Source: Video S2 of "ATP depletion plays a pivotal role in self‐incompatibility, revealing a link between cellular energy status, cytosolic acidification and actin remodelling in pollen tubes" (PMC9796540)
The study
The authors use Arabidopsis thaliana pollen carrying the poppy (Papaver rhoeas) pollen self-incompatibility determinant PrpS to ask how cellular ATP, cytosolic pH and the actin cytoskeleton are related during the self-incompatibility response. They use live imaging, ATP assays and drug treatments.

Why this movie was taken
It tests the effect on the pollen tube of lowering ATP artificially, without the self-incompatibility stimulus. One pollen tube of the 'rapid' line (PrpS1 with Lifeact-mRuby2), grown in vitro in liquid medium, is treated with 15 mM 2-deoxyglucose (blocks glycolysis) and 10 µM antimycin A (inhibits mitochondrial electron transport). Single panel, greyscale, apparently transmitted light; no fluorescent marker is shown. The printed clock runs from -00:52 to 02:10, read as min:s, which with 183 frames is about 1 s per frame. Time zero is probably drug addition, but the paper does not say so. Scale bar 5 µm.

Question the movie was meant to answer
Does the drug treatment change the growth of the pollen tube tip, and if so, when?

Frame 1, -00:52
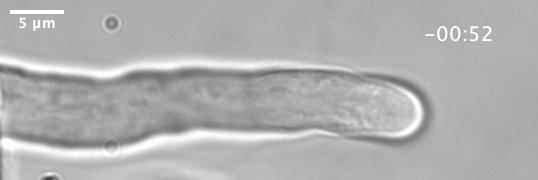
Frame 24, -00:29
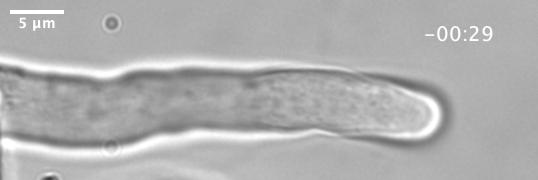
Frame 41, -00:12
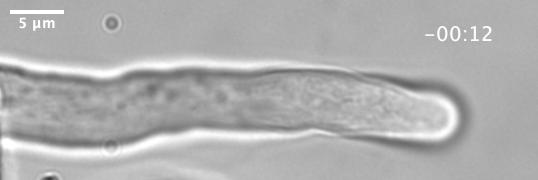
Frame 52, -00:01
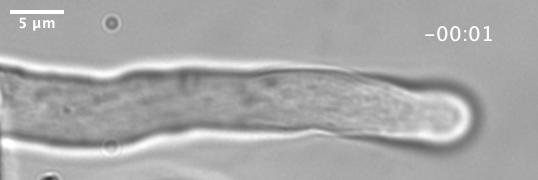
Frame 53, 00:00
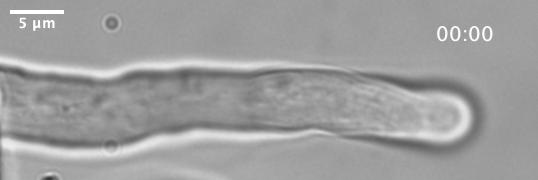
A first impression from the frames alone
Elongation rate and tube width may trade off, so axial slowing may misdate the energy effect. Seen: before zero the tube narrows from about 6 to about 4.5 µm while advance rises from about 4 to 6-7 µm/min. After zero the dome widens as advance falls. Inference from those rough measurements: cross-section times speed stays near 100 µm³/min before zero, so cell volume may be added at a fairly constant rate and only its direction changes. Part of the slowing between about 00:16 and 00:29 would then be lateral redistribution, and the true loss of expansion would start later and end more abruptly than tip position suggests.

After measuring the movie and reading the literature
Last growth burst turned sideways in one tube
In the one pollen tube filmed, the tip bulged to one side as its forward advance slowed after the energy-blocking drugs, but the idea that it trades speed for width at constant volume gain fails, and enlargement outlasts forward advance by only a few seconds.

Pollen tubes enlarge only at the tip, so direction of growth and amount of growth are separate questions. The first reader proposed that this tube trades speed for width at constant volume gain, so that forward slowing misdates the effect of ATP-lowering drugs.

What fails comes first. In the one tube available, with three edge definitions, estimated volume gain before zero varies about twofold and rises and falls with speed (correlation +0.90 to +0.98); its variation exceeds that of speed. Capping the unseen depth does not change this. The reader's own refutation test is met. Vehicle-only addition, replicate tubes and 3D shape cannot be tested: 0 of 3 other movies shows this treatment.

A weaker version survives after zero. The tip stalls for about 4 s at the disturbance that probably marks addition, then resumes. Forward speed regains 75-86% of its earlier peak, depth-capped volume 88-108%, circular volume 94-119%. The dome widens by about 0.7 µm, mainly on its upper flank. Advance relative to the earlier peak is graded from 0.41 downward to 1.47 upward, so the last burst was turned. All directions stop within about 40-44 s.

The consequence for timing is small. Decline in volume starts 4-11 s after decline in tip speed if sections are circular, 2-9 s if depth is capped; in two of three edges the capped difference is about the fit error. Whether volume ends more abruptly is mixed: fitted durations do not show it, steepest drops do.

Seen: one-sided widening and directional rates. Untested: ATP as cause, loss of polarity, real volume. Ordinary steering and addition shock explain much of the same. Defocus may add: the halo thickens 3-4 px just behind the bulge and 1.8 px at its rear, but not at its widest part.

The paper states arrest within 1 min and plots length only. Fig. S6 'Pollen tube 1' is probably this tube; it is drawn flat from about +26 s while the tip creeps about 0.4 µm more. Its other two tubes stop at the arrow, so a delayed burst is at best 1 of 3. ATP was first assayed at 2 min (Fig. 2d), too late to order these events.

Alternating elongation and swelling (PMC4107278) and apical swelling as growth slows (PMC5627395) are already published. What remains is a brief sideways burst in one Arabidopsis tube: modest and ordinary.

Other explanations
1. Reader's constant-volume redistribution: rejected before zero by its own test, about 5%. A restricted post-zero version (some slowing is redirection) survives with a delay of a few seconds.
2. Ordinary steering or bending, in or out of plane, without any energy effect on polarity: FOR the graded directional rates and dome shift. AGAINST: width also grows about 0.7 µm. About 50% as main cause of the bulge; not separable from the best explanation, which describes the same turn.
3. Addition shock (mechanical, osmotic, vehicle): FOR the stall within 1 s of zero at the illumination disturbance. No vehicle movie. About 70% for the stall, 30% for the bulge.
4. Normal fluctuation: tip speed fell nearly as fast before treatment (steepest 10 s drop -1.6 to -2.4 against -2.1 to -3.5 µm/min). AGAINST: area and volume drops are 1.6-3.7 times steeper after, and growth never recovers. The onset still cannot be dated to the drug.
5. Defocus: AGAINST, upper halo at x=468 is unchanged from +15 s (17.5 to 17.3 px) and columns at 400-430 do not widen. FOR, upper halo thickens by 1.8 px at x=460 and 3-4 px at x=445, and the tip halo goes 12 to 21 px. Upper edge at 460 moves about 10 px, so defocus may add to the widening but is unlikely to make it (about 10%).

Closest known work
Nearest: PMC4107278 (passages opened), tobacco tubes: length and width oscillations measured separately and a proposed cycle of pointed-tip elongation then swelling without axial advance. Same: axial and transverse expansion alternate. Differs: other species, no energy block.
PMC5627395 (passages opened): spermine slows pear tubes 3.7 to 0.41 µm/min and widens the apex 7.5 to 10.6 µm. Same: swelling as elongation falls. Differs: agent, slower, tubes recover.
PMC6092427 (passages opened): lily outlines, pulsed tip velocity (period 39±18 s). Same: large normal speed fluctuation. Differs: no volume balance in passages read.
PMC5853864 (passages opened): Arabidopsis kymograph tip tracking and growth regimes; no volume balance in passages read.
PMC9763403 (passages opened): Arabidopsis pollen bioenergetics; cites oligomycin only transiently inhibiting lily growth; no apex shape in passages read.
PMC3489839: abstract only. Rojas et al. 2011: not found by search, not read.
Left as new: only the second-scale sequence in one Arabidopsis tube after combined 2-DG and antimycin A.

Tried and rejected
Constant volume rate before zero: rejected, 3 of 3 edges. Large volume delay: shrinks to 2-9 s when depth is capped. More abrupt volume loss: mixed (fitted duration no, steepest drop yes). Dip from -7 s as ordinary trough: a smoothing effect; raw steps put the stall at 0 s. Widening of old shank: none at x=400-430; dark edge at x=445 gains 0.2-0.3 µm. Defocus: partial contributor, not main cause. Drift: negligible. S3 as control: too coarse. Grad and dark tip positions are pixel-quantised, so frame-level timing rests on lev; there was no synthetic-outline validation.

